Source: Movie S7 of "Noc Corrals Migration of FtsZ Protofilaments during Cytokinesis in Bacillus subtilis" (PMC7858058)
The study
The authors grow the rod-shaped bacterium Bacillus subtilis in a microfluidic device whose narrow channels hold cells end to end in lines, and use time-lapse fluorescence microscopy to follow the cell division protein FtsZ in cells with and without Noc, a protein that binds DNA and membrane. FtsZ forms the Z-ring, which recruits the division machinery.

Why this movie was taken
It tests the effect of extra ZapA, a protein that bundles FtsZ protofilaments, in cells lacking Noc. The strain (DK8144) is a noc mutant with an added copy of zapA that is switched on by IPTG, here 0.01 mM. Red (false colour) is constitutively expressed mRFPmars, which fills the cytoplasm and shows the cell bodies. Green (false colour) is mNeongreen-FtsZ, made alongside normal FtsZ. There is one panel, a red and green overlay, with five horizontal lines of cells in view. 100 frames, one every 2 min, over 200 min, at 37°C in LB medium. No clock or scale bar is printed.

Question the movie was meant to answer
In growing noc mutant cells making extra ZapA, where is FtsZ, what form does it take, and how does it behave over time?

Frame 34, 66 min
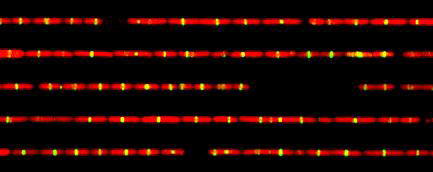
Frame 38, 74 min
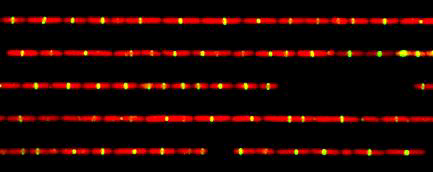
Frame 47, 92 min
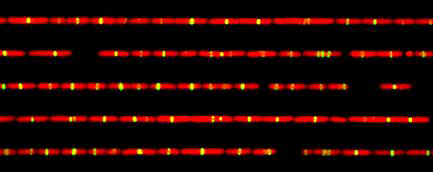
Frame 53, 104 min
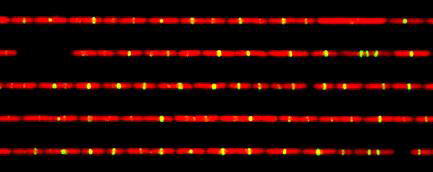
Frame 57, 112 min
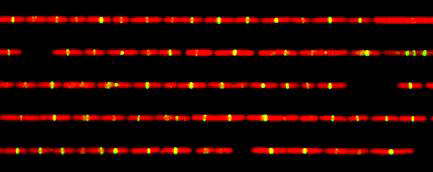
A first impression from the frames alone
One condensed FtsZ ring splits into three lasting neighbouring rings without dividing. Seen: a single mNeongreen-FtsZ band at about 76 min becomes a cluster by 84 min, then at least three adjacent bands by 92 min. These sharpen and persist to 112 min within unbroken mRFPmars. Known: ZapA bundles protofilaments, so extra ZapA would be expected to gather FtsZ into one ring. Inference: bundling may stabilise each assembly without bringing separate ones together, so a ring can split and the pieces become locked in. The starting point is unusual: the extra rings seem to arise from an already compact band, not from loose foci that failed to merge.

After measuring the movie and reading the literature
Extra FtsZ bands build up beside one ring
In two cells of one movie of bacteria lacking Noc and making extra ZapA, a single FtsZ ring gained sharp neighbouring bands until there were three, and in the reported cell the total brightness more than doubled, so the ring did not simply split; the cause is untested.

Cells without Noc let FtsZ slip from a ring and travel; extra ZapA is reported to tighten rings. The first reader saw one ring become three and called it a split locked in by ZapA.

What cannot be tested here comes first. ZapA and membrane were not imaged in this strain, and the same strain without IPTG was not filmed. Cause is therefore untested.

The three bands are real. In line 2 one band (frames 39-40) gains a neighbour at 41, is a pair by 44-45 and three by 46-47, until the cell leaves at frame 57, with no dip in red between bands while the cell elongates.

A plain split does not fit that cell. The old band drops by about 1500 units early, then holds, while the cluster grows from about 6400 to 15,600 units and ordinary rings stay at 3500-5300. Over frames 40-45 a ring at the new septum on that side fades by about as much as the cluster gains, so it may be the source; transfer was not followed.

Other cells do not all agree. Of 8 close multi-band tracks, 6 begin with one compact band; visible total rises clearly in 5 and is nearly constant in 3. Those 3 include the other triple, in line 4: the old band halves, the first new bands lie away from the fading pole ring, and the middle band later vanishes. There, redistribution from the ring is the better reading. So both routes probably occur.

Is it special to extra ZapA? Close triples make up 0.20% of cell-frames here (12 of 5872, from two cells), 0.25% in noc without extra ZapA (9 of 3620; 0.91% against 0.26% at a looser threshold) and none in wild type (0 of 5854). Pairs lasting 5 frames are as many in that noc movie as here (6 and 6). Both count against a ZapA effect. Only triples lasting 5 or more frames are confined to this movie: 1-2 tracks, against none in five other movies. With one movie per strain and so few events this is a hint.

The paper covers splitting and travel in noc, condensation by ZapA and division failure at high ZapA (Figs 4, 6, 7), and Fig 6D shows a few unremarked side-by-side bands. Multiple lasting rings are known from minD mutants (PMC7078482). What is left is a small detail, side-by-side condensed bands that gain material: a new case of a known kind. A ZapA tag, a membrane dye and frames seconds apart would decide it.

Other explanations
1. Splitting or redistribution of a compact ring (first reader). For: 3 of 8 tracks with near-constant total, including line 3 frame 90, where a bright band (peak 1936) becomes two of about 1500 and 900 with a flat total, and the triple in line 4; early loss in line 2; the paper itself describes noc rings splitting. Against: line 2 total up 2.4-fold. As main cause in line 2: 12%; as a contributor there: 40%; as main cause in some other cells: likely (60%).
2. ZapA locks the pieces. For: the only triples lasting 5 or more frames are in S7 (1-2 tracks, against 0 of 13-27 triple tracks in S2, longest 2-3 frames). Against: numbers tiny, pairs equally lasting in S2, one movie per strain. 35%.
3. One short helix. Against: upright, separate bands for 20 min; in line 4 the middle band fades alone. 8%.
4. Division block from locally high ZapA, letting rings pile up. Fits Fig 6A filaments at 0.1-1 mM; compatible with the best reading; untested.
5. Hidden septa. No red dip, but no membrane dye. 5%.
6. Codec, focus or display artefact: 1-2%.
7. Sick cell (red 1326 to 815). Red also falls across the field, so not specific.

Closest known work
Nearest: PMC7858058 (source, opened). Same: this strain; FtsZ leaves a ring, travels and re-forms; ZapA condenses. What is left: two cells in which three sharp bands stand side by side, with growth of the visible total in one.
PMC7078482 (opened, passages): minD mutant in the same device keeps multiple Z-rings per compartment, with long cells. Same: lasting multiple rings. Differs: retained polar rings, not new bands beside a medial ring; Noc and ZapA normal.
PMC8079713 (opened, passages): a diffuse nascent structure condenses into one ring by treadmilling. Differs: one ring.
Seen in search only, not opened: PMC6917738, PMC5717166, PMC2844427.

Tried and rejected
Gaussian fits crashed at window edges, replaced by peak partition sums. The first cross-movie count mixed pixel sizes, repeated after resampling. Rejected on re-check: my earlier claim that new bands always face the dismantled pole (false in line 4), and that lasting groups are special to extra ZapA (pairs last as long in S2). Automatic cell ends failed in some frames; those lengths are not used.

